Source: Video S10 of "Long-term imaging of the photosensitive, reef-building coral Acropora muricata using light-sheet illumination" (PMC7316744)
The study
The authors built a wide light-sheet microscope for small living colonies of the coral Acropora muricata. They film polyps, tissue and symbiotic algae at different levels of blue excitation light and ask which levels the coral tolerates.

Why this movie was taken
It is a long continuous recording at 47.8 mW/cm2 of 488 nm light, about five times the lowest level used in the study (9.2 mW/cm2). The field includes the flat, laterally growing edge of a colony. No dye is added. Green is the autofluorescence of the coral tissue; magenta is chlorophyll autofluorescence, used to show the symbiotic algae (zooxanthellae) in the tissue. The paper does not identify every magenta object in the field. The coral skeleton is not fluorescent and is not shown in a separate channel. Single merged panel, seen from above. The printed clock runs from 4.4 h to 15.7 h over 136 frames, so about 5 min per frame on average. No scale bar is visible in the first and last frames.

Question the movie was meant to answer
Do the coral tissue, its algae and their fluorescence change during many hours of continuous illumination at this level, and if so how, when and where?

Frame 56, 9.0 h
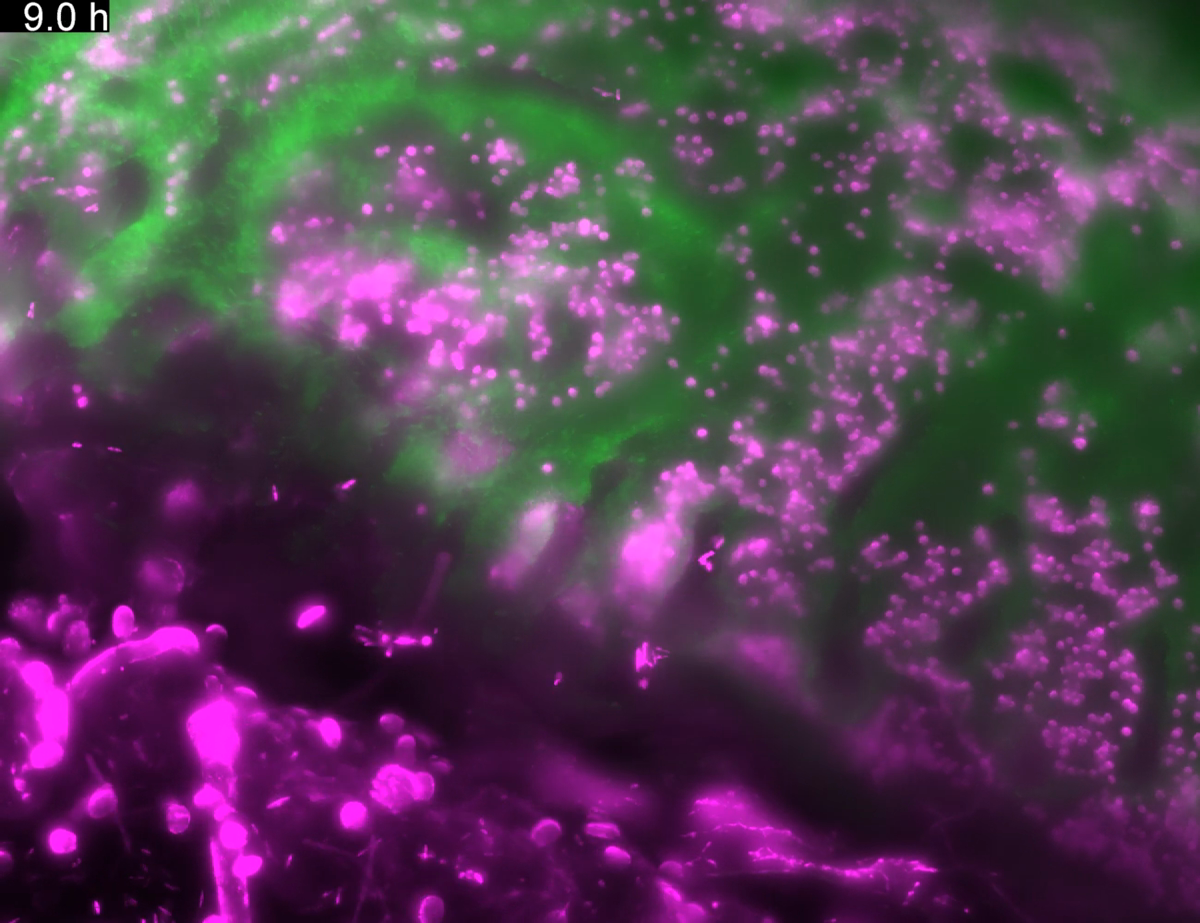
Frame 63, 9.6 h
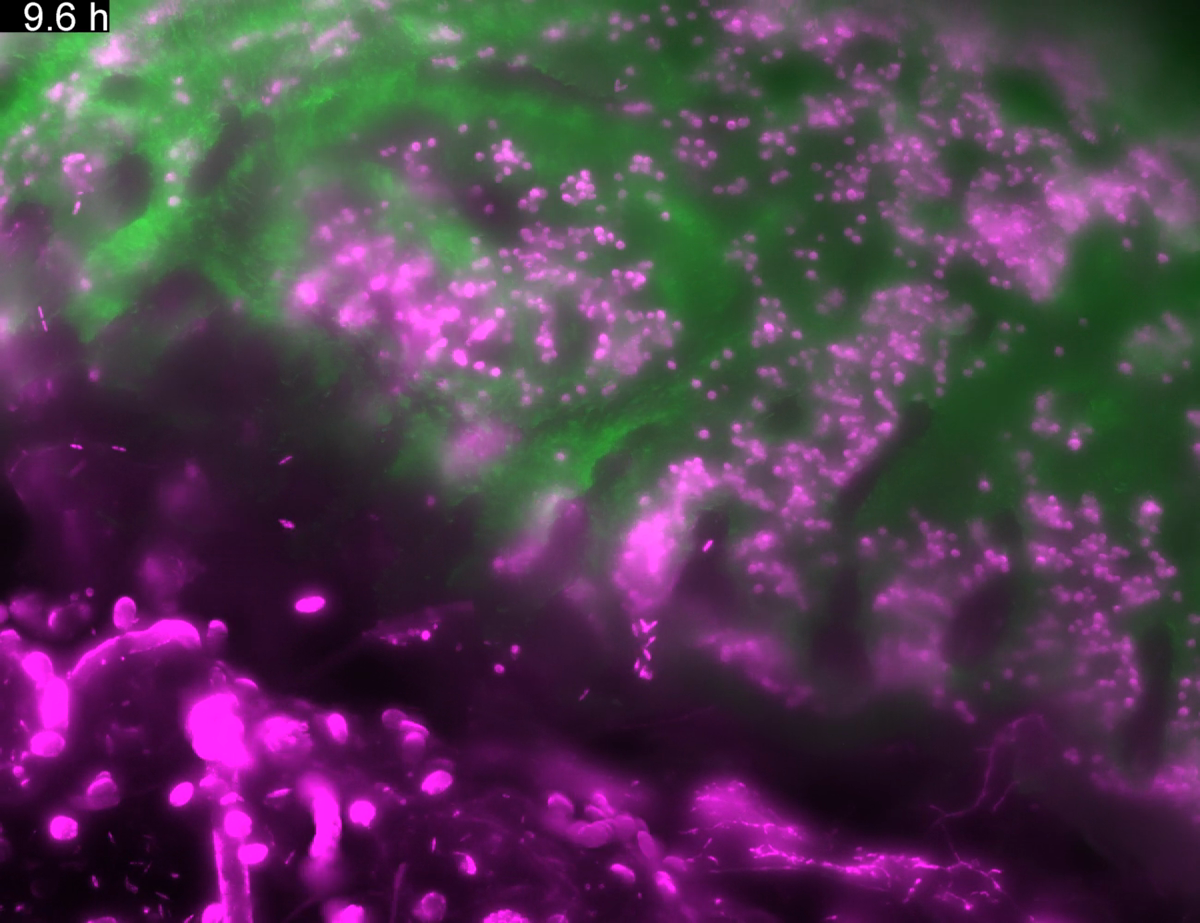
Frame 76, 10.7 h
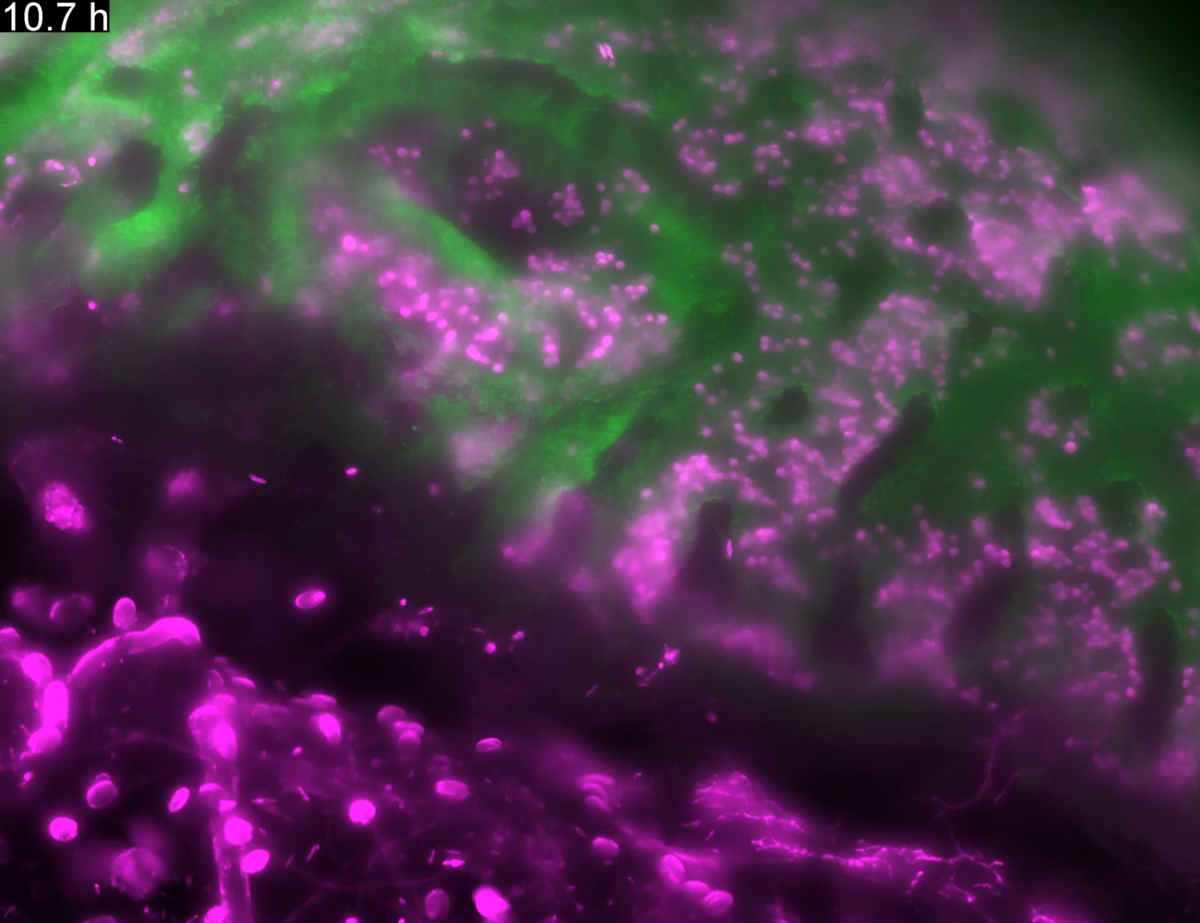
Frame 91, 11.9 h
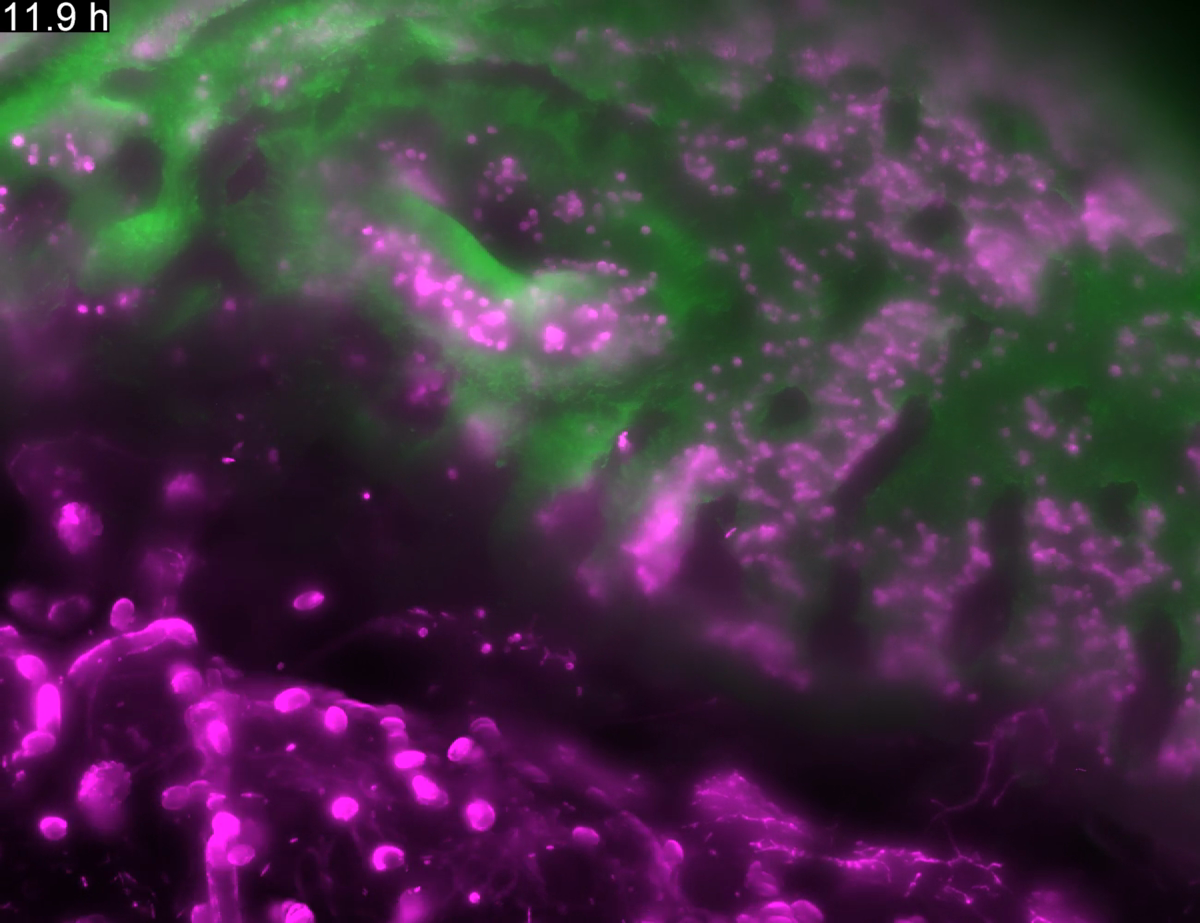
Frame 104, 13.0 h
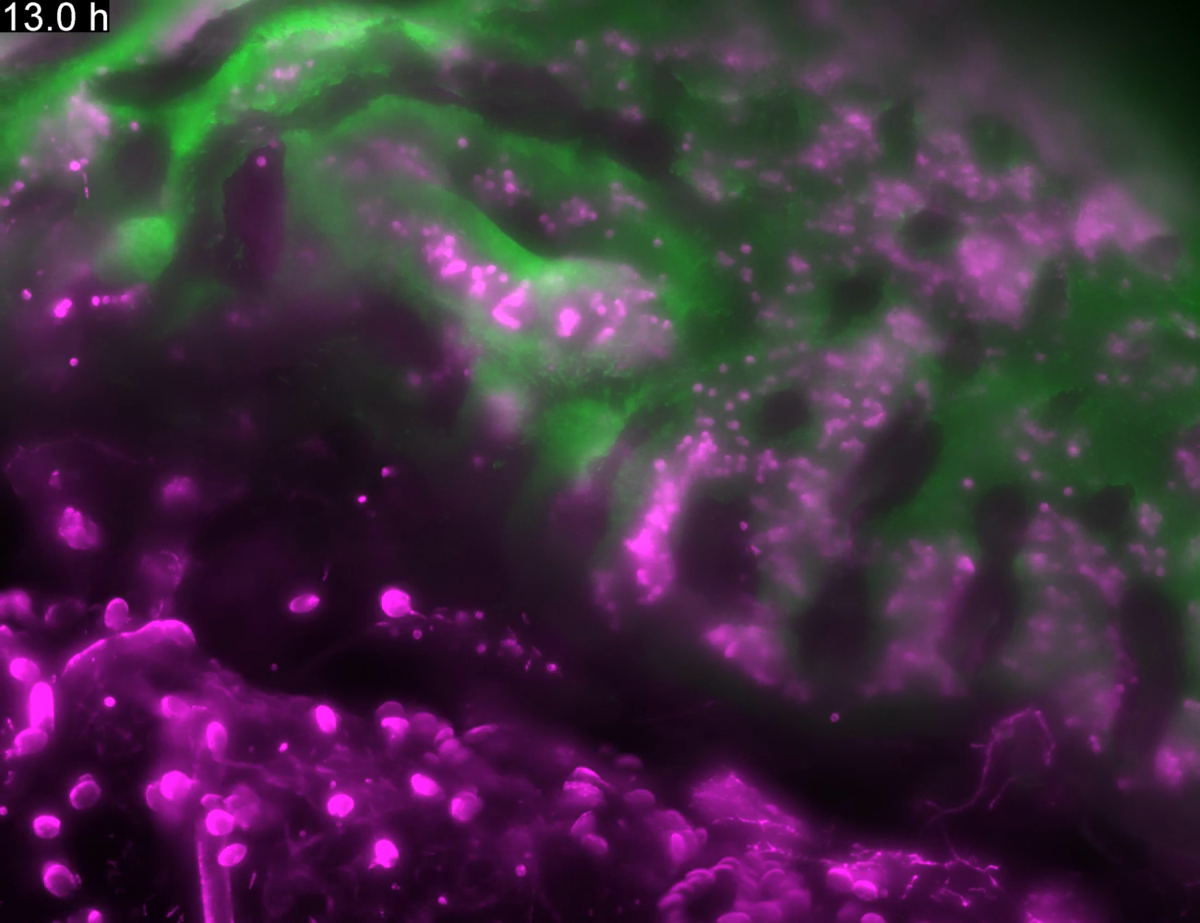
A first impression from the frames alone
The polyp switches from fast reversible lobe cycles to a held contraction more than two hours before gaps spread. Seen: until about 9.4 h the lobes fold and refill within minutes and dark spaces close again. From 9.7 h one such space stays open, the lobe narrows steadily to 11.9 h, and movement stays low afterwards. Gaps spread through the sheet only from about 12.1 h. Inference: loss of relaxation (sustained muscle contraction, loss of gut fluid or failing control) could be an early marker of tissue failure. It is one polyp, so predictive value is a guess.

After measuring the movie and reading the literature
Coral polyp stills as its edge pulls back
Under strong blue light one coral polyp gradually lost its back-and-forth tentacle movement, but the tissue at the colony edge had already begun to pull back and open up before the polyp became lastingly quiet, so in this one recording the stillness was not an advance warning.

In this recording a small Acropora polyp at the growing edge moves constantly at first: its lobes fold and return between successive five-minute frames. The first reader noticed that this stops, and proposed a held contraction more than two hours before the sheet fails.

The order of events, the main claim, is contradicted in the one event available. Dark area rises lastingly at 9.17 h at the margin and 9.34 h inside the sheet, and the first strong edge changes are at 8.8-9.2 h. Between a fifth and a third of 79 sheet tiles change around frames 56-64. The gap growth after 12 h is a second phase.

The loss of movement itself is real. Median lobe activity falls from 0.140 at 7-8 h to 0.028 at 9.6-10.5 h and 0.006 by 12 h, and turns from back-and-forth motion into slow creep. Drift and saturation do not explain it. None of five other movies becomes this still, but they last only 3-6.5 h and none repeats the exposure.

A switch is not established. Activity was falling from about 7 h, and one exponential fits the green signal as well as a step. An extra drop below the early trend appears in 7 of 12 overlapping fits for frames 63-68 and 10 of 12 for 69-74. A held contraction is not established either: the magenta mass narrows by about a fifth but was as narrow at the start, and the lobe front stays extended.

Some measurements speak against a simple edge-first story. The polyp dips at frames 53-57 in 6 of 12 fits, together with the first edge changes, and rebounds in 58-62. The polyp's slow decline is also older than any gap. Polyp and sheet therefore seem to deteriorate together; what fails is the two-hour lead of the stop.

The source paper already reports contraction and rupture from nine to 14 hours; its Fig. 5 shows only 5, 7 and 14 h, and neither the supplement nor its growth graph follows lobe movement. Retraction followed by tearing between polyps is known in Pocillopora under pathogen challenge, and contraction in bright light in Aiptasia.

Cause and mechanism are untested: no same-field control, light-off test, pressure measurement or second polyp exists here. Best reading: one field-wide deterioration, probably from light (75%). The most interesting remaining reading is hydraulic, that opening of the edge stops lobe refilling (0.18). Opening the edge mechanically in low light while filming several polyps would test it.

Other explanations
1) Hydraulic failure: the edge opens, gut pressure falls, lobes cannot refill. For: the last large lobe cycle is at about frame 59, after the edge step at 57-58, and lasting quiet follows. Against: decline from 7 h and the dip at 53-57 come before or with the edge step; lobes stay extended, whereas fluid loss might be expected to collapse them. About 20%; can act with the main explanation.
2) Polyp stop as a marker over two hours ahead (first reader). For: the largest early gap expansion is after 12 h. Against: gaps and margin withdrawal begin before frame 63. About 5%.
3) Sustained muscle contraction. For: magenta mass narrows about 20%. Against: front stays extended; lobes equally narrow at the start. About 15%; not distinguished from passive collapse.
4) Artefact of fading, scaling or focus. Against: correlation ignores overall brightness, no shifts, algae outside the coral keep moving (0.13-0.30). For: some late blur and fading could lower the score. About 5%.
5) Ordinary rest. Against: 0 of 5 comparison movies is this still. For: those last only 3-6.5 h, and frames 63-72 are below their lowest values by less than a factor of two. About 10%.

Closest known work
Nearest: PMC7316744 (source, opened): same movie, contraction and rupture from 9 h already reported; left as new is only the measured run-down of lobe movement in one polyp and its timing against the edge. PMC9723675 (opened): Pocillopora under pathogen challenge retracts polyps, then the tissue between polyps stretches and tears; differs in species, stressor, and no movement trace. PMC10587101 (opened): symbiotic Aiptasia contracts within a minute of excess light; no tissue failure. Seen only in listings, not opened: PMC8258201 and PMC5580424 (polyp bailout), PMC4659590 (hydroid gut flow stopped by a drug). The search was limited to open papers' titles and abstracts, so absence is weak evidence.

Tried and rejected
Sharp switch at frame 63 in the polyp (not better than exponential in green; extra drop depends on channel and baseline; my first test in a check used green lobes only and looked stronger). Contraction as front retreat (not seen). Dark space opening (mean unchanged). Stage drift, saturation. Two-hour lead (contradicted). The persistent-change metric finds both visible sheet jumps, near frames 57-58 and 94-97, so its quiet intervals count. One run stopped for memory and was redone.

